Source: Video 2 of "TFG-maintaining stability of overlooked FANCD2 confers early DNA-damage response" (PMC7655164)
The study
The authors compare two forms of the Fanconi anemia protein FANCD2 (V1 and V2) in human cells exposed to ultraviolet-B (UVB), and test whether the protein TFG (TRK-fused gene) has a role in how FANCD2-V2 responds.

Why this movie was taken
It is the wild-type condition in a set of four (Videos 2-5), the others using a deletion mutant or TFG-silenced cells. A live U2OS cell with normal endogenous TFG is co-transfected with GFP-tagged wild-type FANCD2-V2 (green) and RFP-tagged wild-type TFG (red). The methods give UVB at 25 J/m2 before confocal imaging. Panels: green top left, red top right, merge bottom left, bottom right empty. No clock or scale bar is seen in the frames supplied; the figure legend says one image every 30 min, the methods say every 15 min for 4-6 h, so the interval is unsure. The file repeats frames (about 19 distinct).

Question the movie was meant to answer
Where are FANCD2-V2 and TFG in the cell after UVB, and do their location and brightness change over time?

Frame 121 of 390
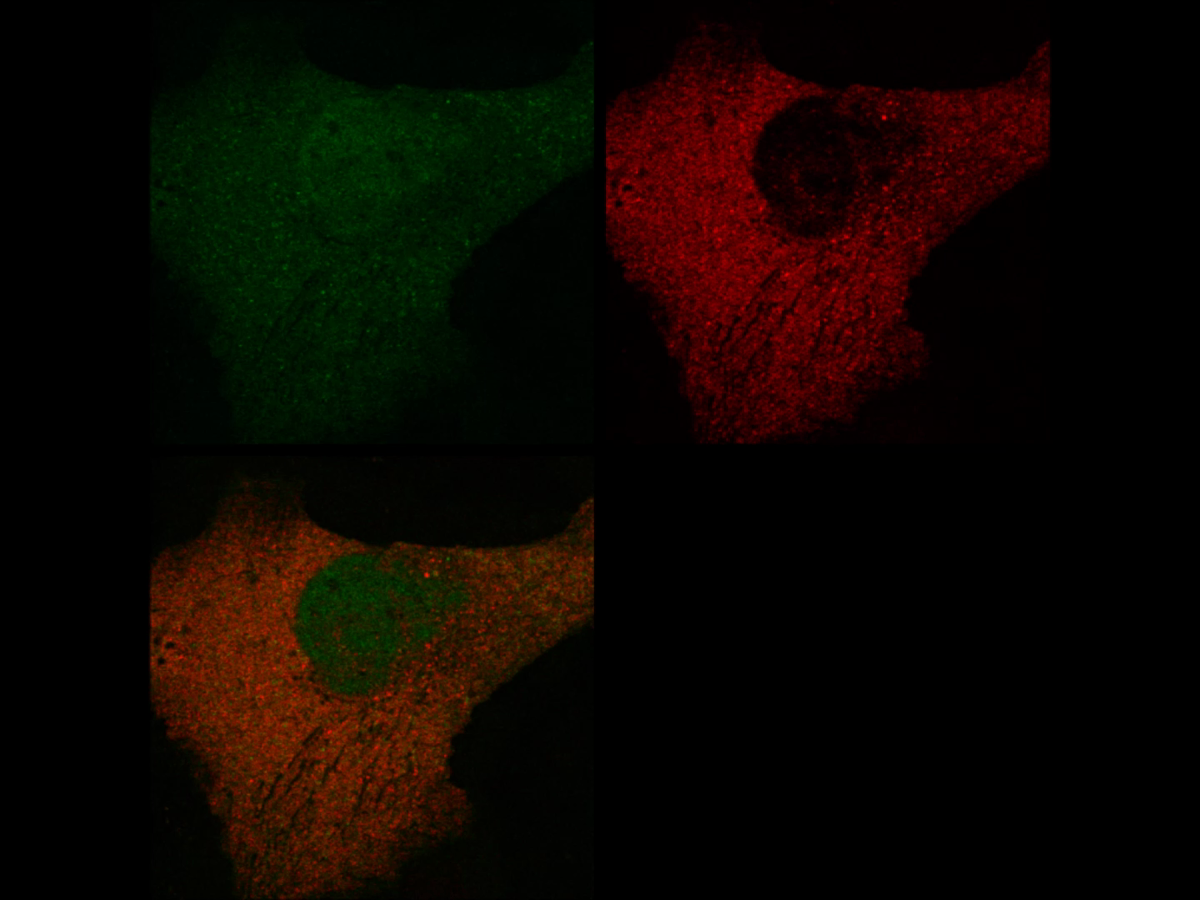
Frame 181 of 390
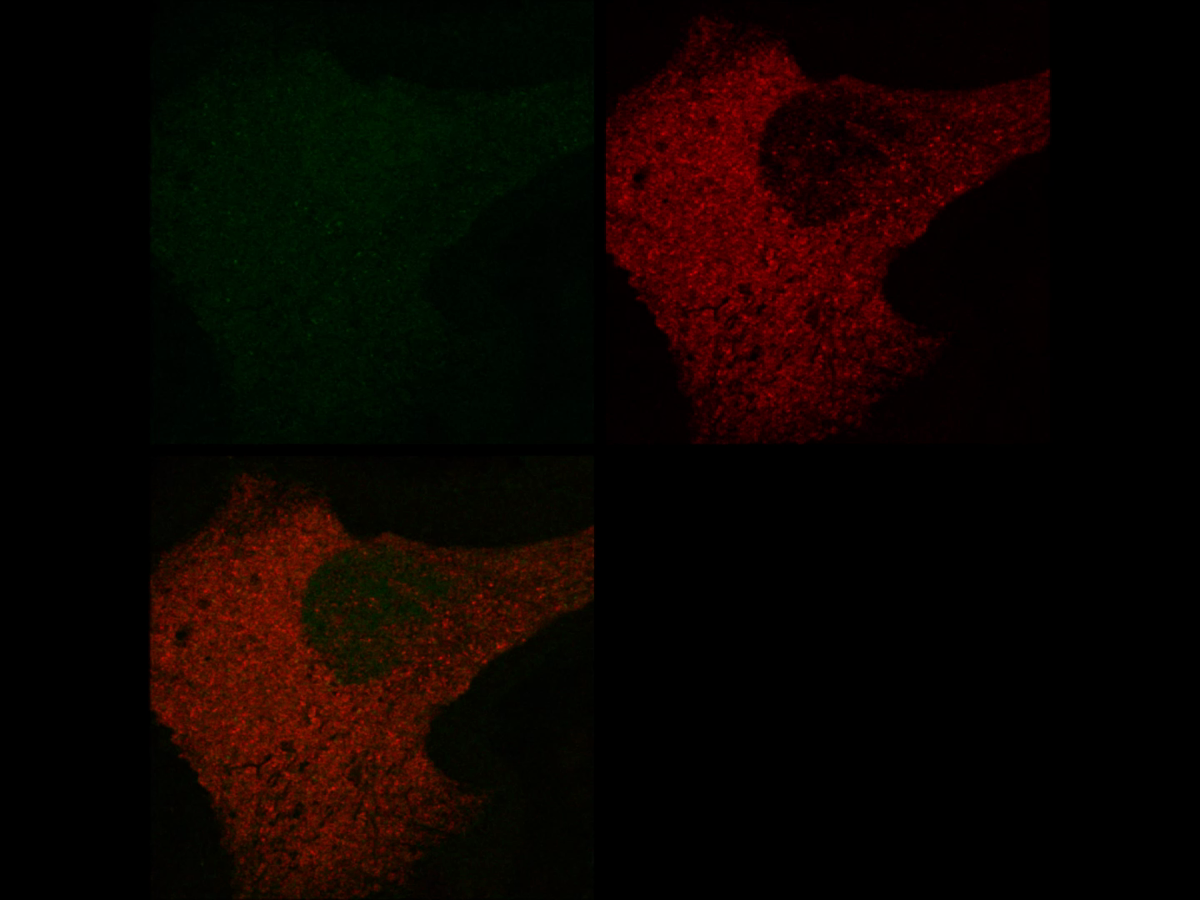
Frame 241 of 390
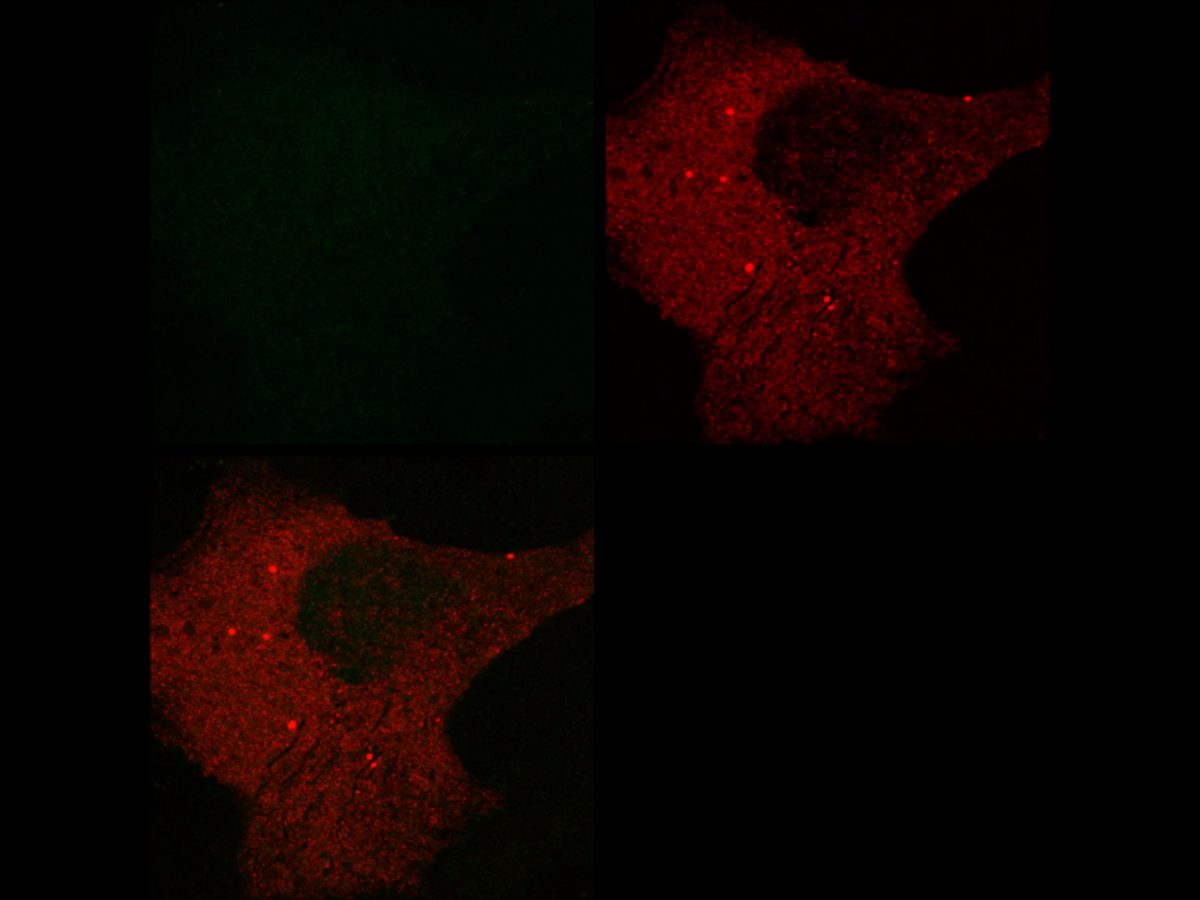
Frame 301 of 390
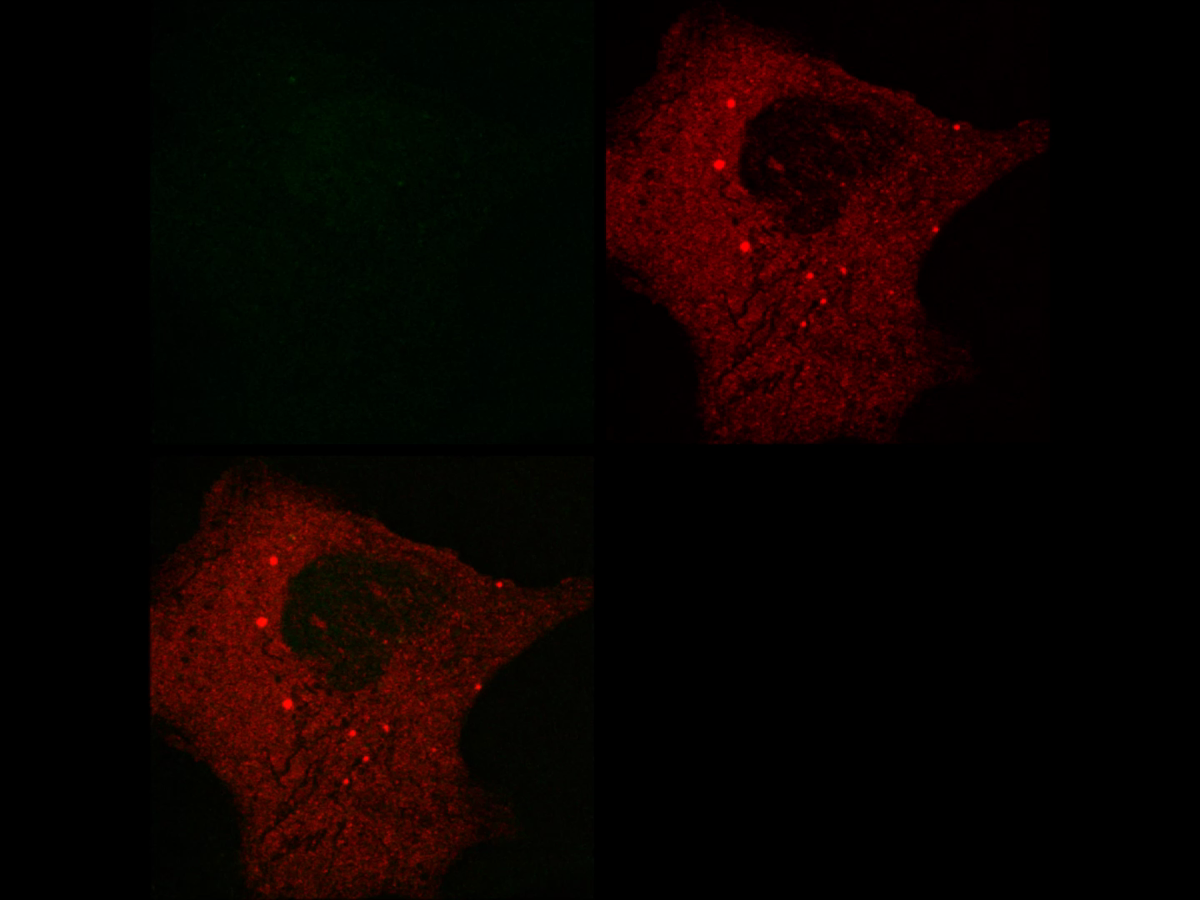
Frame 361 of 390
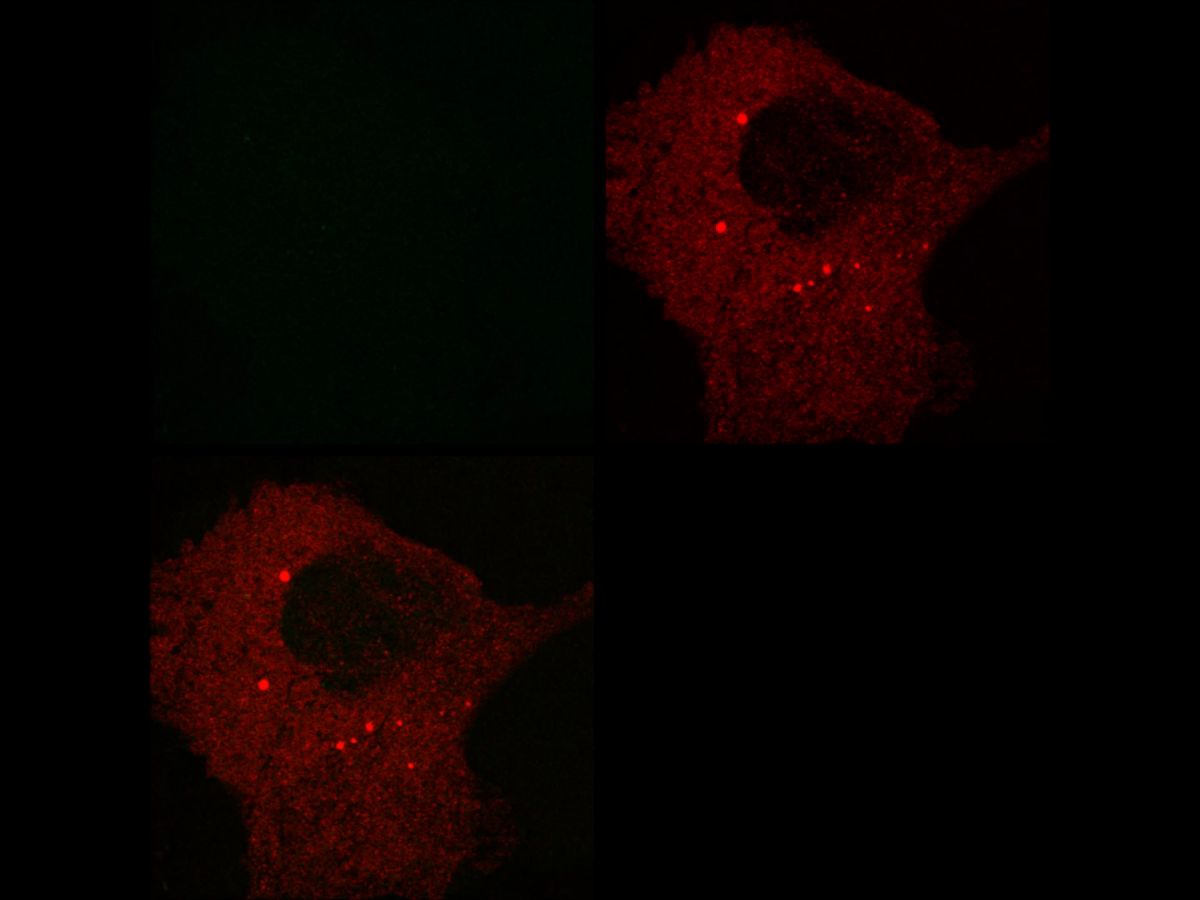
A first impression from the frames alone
TFG condenses into compact bodies only after its diffuse level has peaked. Seen: no large TFG bodies at 155 or 181, a few at 217, and about seven to nine from 241 on. The notes put the diffuse TFG peak near 151, with a decline afterwards. Established: overexpressed TFG can condense without DNA damage in HeLa cells. Inference: a simple concentration threshold should be crossed while TFG is rising or at its peak. Onset during the decline instead suggests slow nucleation, a lowered threshold (stress, modification, ER-export or translation change, light dose), or delivery to degradative vesicles. The background does not predict this late event, and it may be the clearest change in organisation in the movie.

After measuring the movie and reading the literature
TFG protein clumps late in UVB-treated cells
In three of three UVB-exposed human cells made to overproduce normal TFG, protein that was spread through the cytoplasm gathers into a few round bodies partway through the movie, much as overproduced TFG was later reported to do in other human cells with no UVB in the experiment; the cause here is untested.

The tests that would settle cause (unirradiated cells, z-stacks, expression series, markers) do not exist in these files, so cause is untested.

TFG is an ER-exit-site protein that forms condensates. In this UVB-treated U2OS cell, RFP-TFG is diffuse for the first seven of 13 distinct images and then gathers into several round cytoplasmic bodies. Compact bodies go from 1 at f151 and f181 to 7 at f211 and 7-11 afterwards; the largest grows from 32 to 106 px, and a separate blob filter agrees. f241 bodies pasted into earlier images are recovered 68-70 of 70, f211 bodies 55-62 of 70. The detector used for that test also counts 4-12 objects before onset, and another contrast count failed outright, so the onset rests on the absolute and blob counts and on the images themselves.

'Only after its diffuse level has peaked' is weaker in this cell. Mean signal is 11% below peak at onset and total signal 5% below its maximum. The fall is in the left cytoplasm and not the lower cytoplasm, where bodies also form, and coincides with a jump over the nucleus that suggests focus or shape change. Yet the order repeats: bodies follow the brightest image in 3 of 3 wild-type TFG cells, with larger falls in Videos 3 and 4. Those two cells contract, and bleaching is uncorrected.

Bodies occur in 4 of 4 RFP-TFG movies and in 0 of 2 with RFP-FANCD2-V1. Video 5, with TFG lacking aa5-100, has them from the first image; its dim neighbour shows none early.

The reader held that a simple threshold should be crossed on the rise. Slice brightness indeed does not support a bare threshold. Delayed nucleation from a supersaturated cytoplasm, one of the reader's options, is my choice (about 55%, inferred). Stress or shrinkage is the main rival (about 28%). The nearest paper describes overexpressed TFG in HeLa, dispersed and then suddenly condensing, growing and fusing; the passages read involve no UVB (PMC12009431). Degradative vesicles, stress granules and fusion here are unproven.

The source paper's passages on these movies discuss the green protein. Figure 3C stops at 2.5 h, before bodies appear in this cell, and shows them uncommented in the Video 5 row. What remains is a probably unreported feature of four movies, and a new instance of a known behaviour.

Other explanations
(1) Stress or imaging change (UVB damage, phototoxicity, evaporation, cell rounding) that lowers the threshold or concentrates TFG: about 28%, compatible with the best explanation. For: 2 of 3 wild-type cells shrink strongly in the plane (Video 3 from 120k to 46k px, Video 4 from 48.6k at f31 to 24k) while bodies enlarge, and onset follows the signal peak in 3 of 3. Against: main-cell area is 95-112k px throughout, though cropped by the field. No unirradiated control. (2) Bodies already present out of focus: about 8%. For: nuclear-region signal changes at f181. Against: bodies at dispersed sites, larger later, repeated in 2 of 2 other wild-type movies; no z-stack decides it. (3) Stage temperature: about 5%. TFG disperses at 22 C and condenses on warming to 37 C; temperature not given in the methods passage read. (4) Autophagic or lysosomal delivery, or stress granules: about 4%; no markers, so untested. UV stress granules are known (search result only). (5) FANCD2-V2 recruitment: no evidence; late green excess at red maxima is 0.3-0.7 grey levels, below local spread 0.9-1.6, but green has nearly faded and the red maxima come from the weak detector, so not excluded.

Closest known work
Nearest, PMC12009431 (opened; Nat Commun 2025): overexpressed TFG in HeLa is first dispersed, suddenly condenses into sub-micron foci that grow over minutes and fuse to several microns; not dependent on the mEGFP tag; condenses on warming; phosphomimetic TFG fails to condense. Same: diffuse-to-body switch, growth. Left as new: U2OS cells after UVB, and onset after the brightest image in 3 of 3 wild-type cells, both without a control; the passages read do not compare onset with a diffuse peak. PMC13276355 (opened): TFG condensate shape is preserved across TFG truncations, and TRK-T3 lacking PB1 still condenses; so bodies in Video 5 (aa5-100, containing PB1, deleted) are not surprising. PMC10112967 (keyword search inside the paper gave no match for TFG; abstract): stress-induced Sec bodies of ER-exit-site proteins that coalesce by fusion. PMC7648617 (not opened, search result): UV induces G3BP1-dependent stress granules.

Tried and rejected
Nuclear area as a proxy for volume loss: failed in Video 3, erratic in the main movie; in Video 4 it falls 9.9k to 8.4k px, which leans towards shrinkage but depends on the threshold. Contrast-based blob count: spike-in 17-22 of 60, counts texture. Relative-threshold detector: good spike-in recovery but 4-12 objects before onset in the main movie, and 6-16 in early Video 3 and 5-14 in early Video 4, so no clean onset from it in any movie. Blob filter under-calls in Video 5. Green recruitment in Video 4: excess 23 to 2 grey levels, highest in the first image and fading with the green signal, so no evidence for recruitment. Mass conservation at a possible fusion: not met, cores clipped. One script returned nothing. Searches found no account of TFG bodies after UV.

